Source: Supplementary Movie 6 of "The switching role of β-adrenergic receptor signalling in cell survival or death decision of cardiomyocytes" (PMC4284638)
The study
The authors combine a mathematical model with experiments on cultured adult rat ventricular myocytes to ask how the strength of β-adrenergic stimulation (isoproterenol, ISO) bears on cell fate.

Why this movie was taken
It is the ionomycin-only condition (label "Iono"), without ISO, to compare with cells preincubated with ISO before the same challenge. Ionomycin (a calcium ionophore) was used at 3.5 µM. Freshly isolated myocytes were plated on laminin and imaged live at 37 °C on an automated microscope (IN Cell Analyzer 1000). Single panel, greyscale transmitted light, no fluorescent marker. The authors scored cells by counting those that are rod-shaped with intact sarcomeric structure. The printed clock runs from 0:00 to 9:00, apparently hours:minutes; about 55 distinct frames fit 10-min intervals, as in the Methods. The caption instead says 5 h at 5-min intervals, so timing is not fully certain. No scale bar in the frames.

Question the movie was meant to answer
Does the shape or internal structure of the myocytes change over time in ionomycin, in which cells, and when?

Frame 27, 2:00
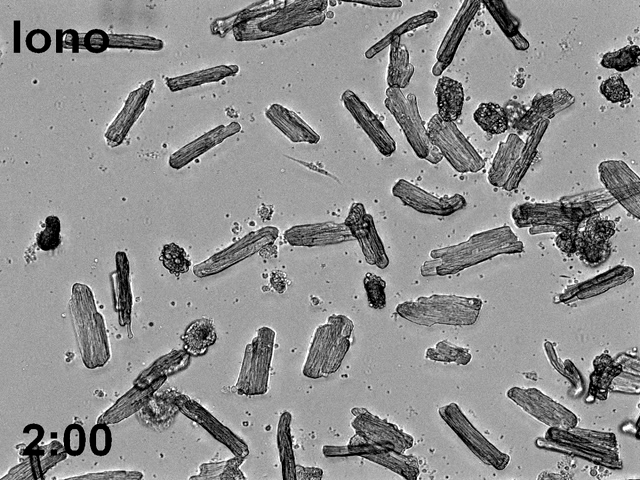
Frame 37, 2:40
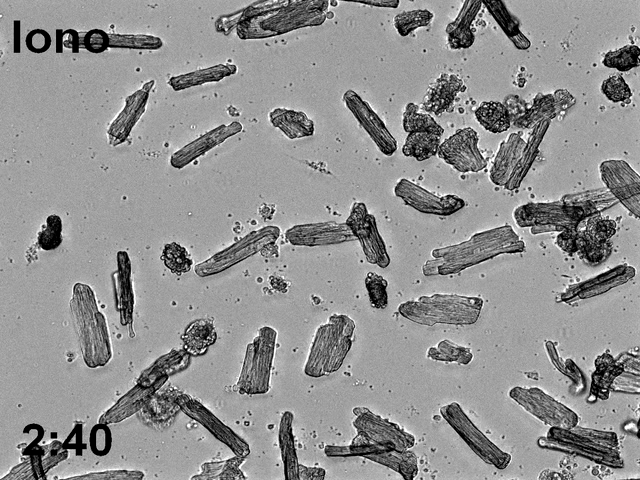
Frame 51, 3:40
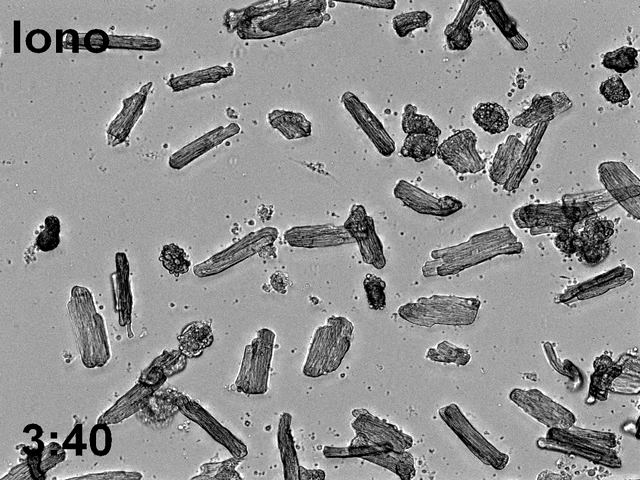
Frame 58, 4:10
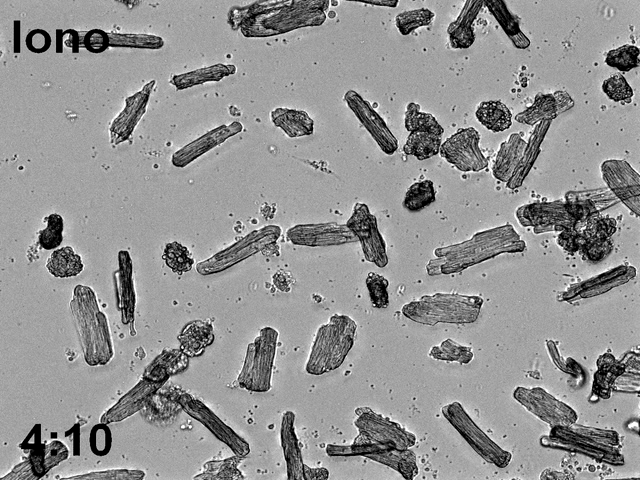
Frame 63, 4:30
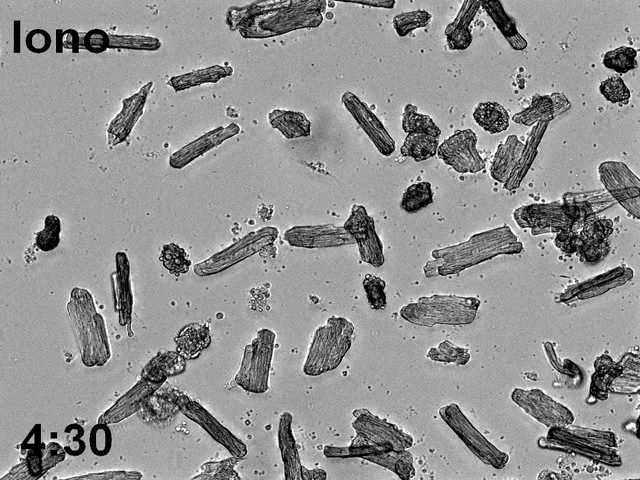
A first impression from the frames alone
Abrupt collapses are confined to one part of the field and to about two hours, while slow shortening dominates elsewhere and later. Frames: the clearest abrupt failures, between about 1:50 and 3:50, all lie in the upper part of the field. Lower-field rods stay extended through 2:20-2:40. The clearest slow shorteners (the broad tapered cell, the short broad cell and the broad cell beside the narrow dark rod) are mostly in the lower half and continue to 9:00. Inference: a purely cell-by-cell calcium threshold does not predict this grouping. Uneven ionophore delivery, a local release from dying cells, local flow, or the higher cell density there could produce it. The slender edge rod behind the clock and the paired rods partly break the pattern, so it may be chance in a single field.

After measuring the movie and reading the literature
Six neighbouring heart cells collapse within ten minutes
In one field of heart muscle cells given a calcium ionophore, six of the eight scored cells in one small patch crumpled within the same 10-minute gap between pictures, which suggests a shared local trigger, but the cause is untested, may be a disturbance in the dish, and the event has no firm repeat.

The first reader saw abrupt failures in the upper field between about 1:50 and 3:50 and slow shortening below. The named cells do collapse, but the pattern is different: most of it is one event.

Of 39 hand-marked cells, eight were kept as abrupt collapses. Six fall in the interval 2:20->2:30: the slim rod, three rods of the touching group, the knob-ended rod and the isolated small rod. One of these, g8, was assigned by eye against its automatic time. Within the patch, 6 of 8 scored cells collapse; a dark rod never does, and the bent cell follows 80 minutes later. The edge rod had failed at 1:50->2:00.

Simulation makes six of eight in one interval unlikely even within two hours (P=1.4e-4), and the six are close together (p=0.0001). Both tests were chosen after seeing the burst. The space-time permutation test does not support clustering (p=0.25 manual, 0.51 automatic), although tied times weaken it, and abrupt cells lie in denser surroundings. One spindle-shaped non-myocyte appears to lose its tails in the same interval; its contrast falls then, but was equally low in the first hour.

The wider regional claim does not hold. As three occasions, the upper-field bias may be chance; an excluded lower-left pair may be a counterexample; slow shortening is present in both halves.

A shared brief local trigger is therefore likely but unproven. Contact could carry the collapse along four touching cells, but not to the isolated rod. A disturbance in the dish is the leading single explanation, though none is seen and the speck test found no local displacement, with little power. A diffusible death signal is possible; the other two collapses, however, set off no neighbour.

Of five other movies, none repeats it firmly. The ISO 10 uM + ionomycin field has a visually similar corner burst, three cells by threshold and not significant. ISO 10 nM and control show none; H2O2 deaths are mostly staggered, with weak grouping not excluded (p=0.08).

The source paper passages do not mention the shared timing. Fig. 4h seems to use one of the six cells as its ionomycin example, at 0:00 and 5:00 only. Supplementary pages were searched by keyword, not viewed. Spread of hypercontracture between coupled myocytes is known. What remains new is one burst that includes a separate rod. Fast calcium imaging in replicate fields would decide.

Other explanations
(a) Diffusible damage from a dying cell, about 15%. For: a non-contacting rod is included. Against: dark rod in between spared, no source and no order seen, and the edge-rod and bent-cell collapses set off no neighbour (0 of 2).
(b) Contact chain (pulling or gap junctions), about 20%. For: slim rod, g8, g9, g10 touch end to end (4 of 6); abrupt cells are in denser places (p=0.004). Against: isolated rod not in contact, knob rod not clearly so.
(c) Independent cell-by-cell failures coinciding by chance, about 23%. For: n=1 burst chosen after seeing it, Knox p=0.25 and 0.51, no firm repeat. Against: P=1.4e-4 even within two hours, compact in space.
(d) Lasting regional ionophore gradient, <=2%. Against: predicts staggered failures, and slow shortening is in both halves.
(e) Imaging or editing artefact, <1%. Changes persist to 9:00 and the rest of the field continues.

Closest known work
Nearest opened: PMC12325465 (by keyword), a review that cites spread of hypercontracture between paired cardiomyocytes through gap junctions (Ruiz-Meana 1999) and its block by heptanol (Garcia-Dorado 1997); those originals not opened. Same: neighbours hypercontract together. Differs: reperfusion setting and coupled cells. Left as new: one burst under ionophore that includes at least one separate rod; mechanism unknown.
PMC7771078 (by keyword): laser killing of one cell raises Ca2+ in nearby embryonic rat myocytes and fibroblasts; connected culture, imposed injury.
PMC13705572 (by keyword): phospholipase causes lag then sudden hypercontracture, varying >2-fold between adult rat myocytes; no grouping in passages read.
PMC5487341 (by keyword): ionophores in adult myocytes; no neighbour effect in passages read.
PMC11639682, PMC11947162 (not opened, abstracts): ferroptosis waves and contact-dependent spread in other cells.

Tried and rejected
Automatic segmentation: found 4 events in the main movie and its Knox test was null (p=0.51); it merges or misses touching cells. Manual Knox: p=0.25. Length profile: misses g10 (2%). Debris-displacement test for flow: nothing found, few spots, no positive control, so flow is not excluded. Spindle contrast: drops at 2:30, but first-hour values overlap later ones, so the picture is the main evidence. Changed-pixel counts: confounded by focus and debris. Replication in the 10 uM movie: rejected as statistically weak. Upper-field bias: rejected as an independent finding, as it rests on three occasions. Front speed: not attempted, because sampling shows no order and the movie has no scale bar.

